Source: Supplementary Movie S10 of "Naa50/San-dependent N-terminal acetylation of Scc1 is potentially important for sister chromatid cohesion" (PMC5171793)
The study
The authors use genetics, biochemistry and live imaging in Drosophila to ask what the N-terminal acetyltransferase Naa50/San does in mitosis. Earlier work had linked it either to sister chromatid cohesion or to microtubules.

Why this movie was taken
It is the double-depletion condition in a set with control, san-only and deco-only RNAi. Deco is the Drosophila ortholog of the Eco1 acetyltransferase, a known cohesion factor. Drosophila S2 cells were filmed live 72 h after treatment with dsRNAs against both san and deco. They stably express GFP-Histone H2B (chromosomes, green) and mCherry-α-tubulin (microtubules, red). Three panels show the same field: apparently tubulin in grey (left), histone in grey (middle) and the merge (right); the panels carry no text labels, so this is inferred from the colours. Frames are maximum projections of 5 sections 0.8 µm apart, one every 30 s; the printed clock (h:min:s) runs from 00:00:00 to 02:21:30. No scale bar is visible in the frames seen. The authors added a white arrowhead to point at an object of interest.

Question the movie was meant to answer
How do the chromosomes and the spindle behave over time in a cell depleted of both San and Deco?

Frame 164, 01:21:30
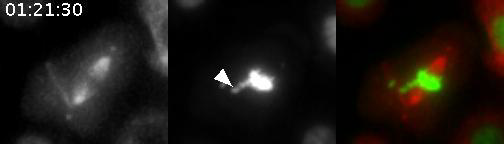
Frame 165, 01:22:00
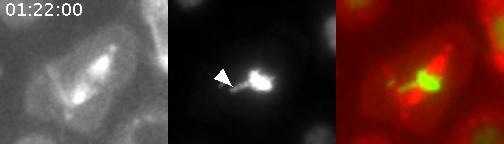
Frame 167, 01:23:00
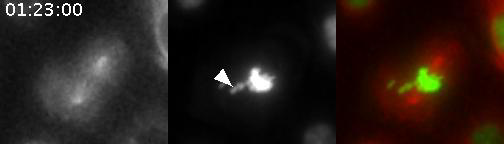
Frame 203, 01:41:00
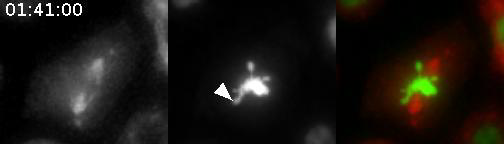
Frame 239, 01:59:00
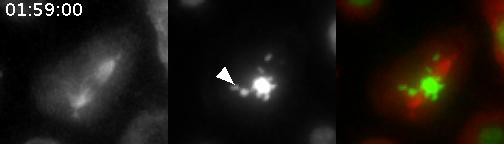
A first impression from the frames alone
A separate microtubule tuft is absorbed into an existing pole, followed by poleward chromatin movement. A third tubulin-dense tuft stands beside the spindle at 01:49:00 next to the chromatin knob. By 01:53:00 it is no longer separate, and knob chromatin lies in the half-spindle near that pole. The order suggests that a chromosome-associated fibre was gathered in and delivered its cargo. Pole focusing of kinetochore fibres by motors is established, but following one fibre with its chromatin cargo in a cohesion-compromised cell would be informative. That the fibre carries the knob is inferred.

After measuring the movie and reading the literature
A stray spindle fibre swings into the pole
In one dividing fly cell treated to remove two cohesion factors, a side fibre of the spindle swings across and merges with the far pole while nearby chromatin moves the same way; similar gathering-in of stray fibres also appears in a control cell of the same study and was already known.

A mitotic spindle keeps its shape partly by gathering stray microtubule bundles into its two poles. The reader saw a third tubulin tuft beside the spindle of a San- and Deco-depleted cell, saw it vanish, and proposed that it was absorbed by a pole and then delivered chromatin there. Whether the fibre pulls chromatin cannot be tested here: the frames are projections, there is no kinetochore or minus-end marker, no motor was removed, and this is one event in one cell.

The tuft is real. It is brightest between 01:48:00 and 01:50:00, more than three times the background level, and merges with the right pole by about 01:51:00-01:51:30. Brightness and sharpness are steady, with no repeated frame.

Its history differs from the description. Measured around the lower-left pole, relative to the spindle axis, a lateral fibre can be followed from about 01:17. It leans in to about 40 degrees by 01:44:00, swings back slightly, then closes the remaining angle in about three minutes. The simplest reading is that the tuft is the outer part of this fibre. A separate chromatin-grown fibre overlapping it remains possible, because the outer part is the brighter and its tip bends away from the right pole around 01:44:30-01:46:00.

The order is also different. The tuft closes on the knob from 13 to 4 pixels between 01:48:00 and 01:50:00, and in the next frame both move poleward with the tuft still over 10 pixels from the pole. This meets the reader's own condition for refuting delivery after absorption. Joint movement fits the timing, but two measurements go against the knob being cargo: it had been nearing the tracked pole since 01:48:30, and it is ahead of the tuft at 01:50:30. A second lobe at the tuft's base trails behind and is a better candidate. Chromatin had also entered this half-spindle earlier, so coincidence stands as a rival.

Fibre gathering is not special to this depletion. It is visible in 2 of 5 other movies opened: San-depleted S2 and control S7. It was not seen in S6, S8 or S9; the last two start near metaphase.

The paper attributes oscillation of single chromatids to capture and release by microtubules. Figure 3D skips these minutes, and no passage found mentions the fibre. Peripheral kinetochore fibres turning toward the poles in S2 cells were described in 2004, as summarised in PMC9323100. This is a new example of a known process.

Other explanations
1. Separate kinetochore-driven fibre, grown outward from chromatin at the plate edge and captured by the right pole; the older lateral fibre only overlaps it. About 25%. For: brighter distally, base abuts chromatin, tip bends away from that pole at 210-213 next to a small chromatin dot. Against: the angular ridge is continuous from about frame 155 to the merger.
2. Coincidence: the knob makes a usual chromatid excursion while a fibre zips in. About 17%. For: earlier excursions, the paper's stated oscillation, gradual approach from 218 and knob ahead at 222. Against: its main step begins within one frame of the closest tuft approach.
3. Projection, focus or display artefact. About 3%. Against: smooth movement over more than 10 frames with stable intensity and sharpness; a difference in depth cannot be excluded.
4. Effect specific to San and Deco loss: not supported, since fibres are also gathered in 1 of 1 control movies opened (S7).

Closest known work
PMC9323100, the only literature paper opened (keyword passages): it summarises Maiato and co-workers 2004, where k-fibres of mono-oriented chromosomes in living GFP-tubulin S2 cells extend to the periphery until they meet astral microtubules and become oriented toward the poles. Same: cell line and gathering of peripheral fibres toward a pole. Differs: cohesion compromised, and an apparent long-lived link to the opposite pole. What is left as new is only that link with chromatin moving alongside, 1 event. The 2004 paper itself was not found in search and not opened.
PMC6533735, abstract opening only: fission yeast microtubules meet obliquely and rotate into antiparallel bundles. Same: rotation into the spindle. Differs: organism, no chromatin.
PMC5706958 and PMC6635507, search abstracts only: NuMA/dynein at minus ends; k-fibre re-anchoring. Mammalian cells.
PMC6168270, abstract opening only: cohesin decay; no fibre capture mentioned there.

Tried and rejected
1. Brightness flash or focus artefact: none in frames 199-240.
2. Spindle rotation as the cause of the sweep: rejected, angles are relative to the pole-pole axis.
3. Least-cost tubulin path from tuft to each pole: the minimum is higher to the lower pole in 10 of 13 frames, lower in 3 (210, 212, 222) and nearly equal at 219; not decisive.
4. Automatic angular kymographs for S7 and early S10 failed because both trackers converged on one pole; discarded. S7 was judged by eye. The S2 kymograph has a tracking jump near frame 45.
5. Specificity to double depletion: not supported.
6. Micrometre speeds not given; the figure crop was not calibrated against the movie.

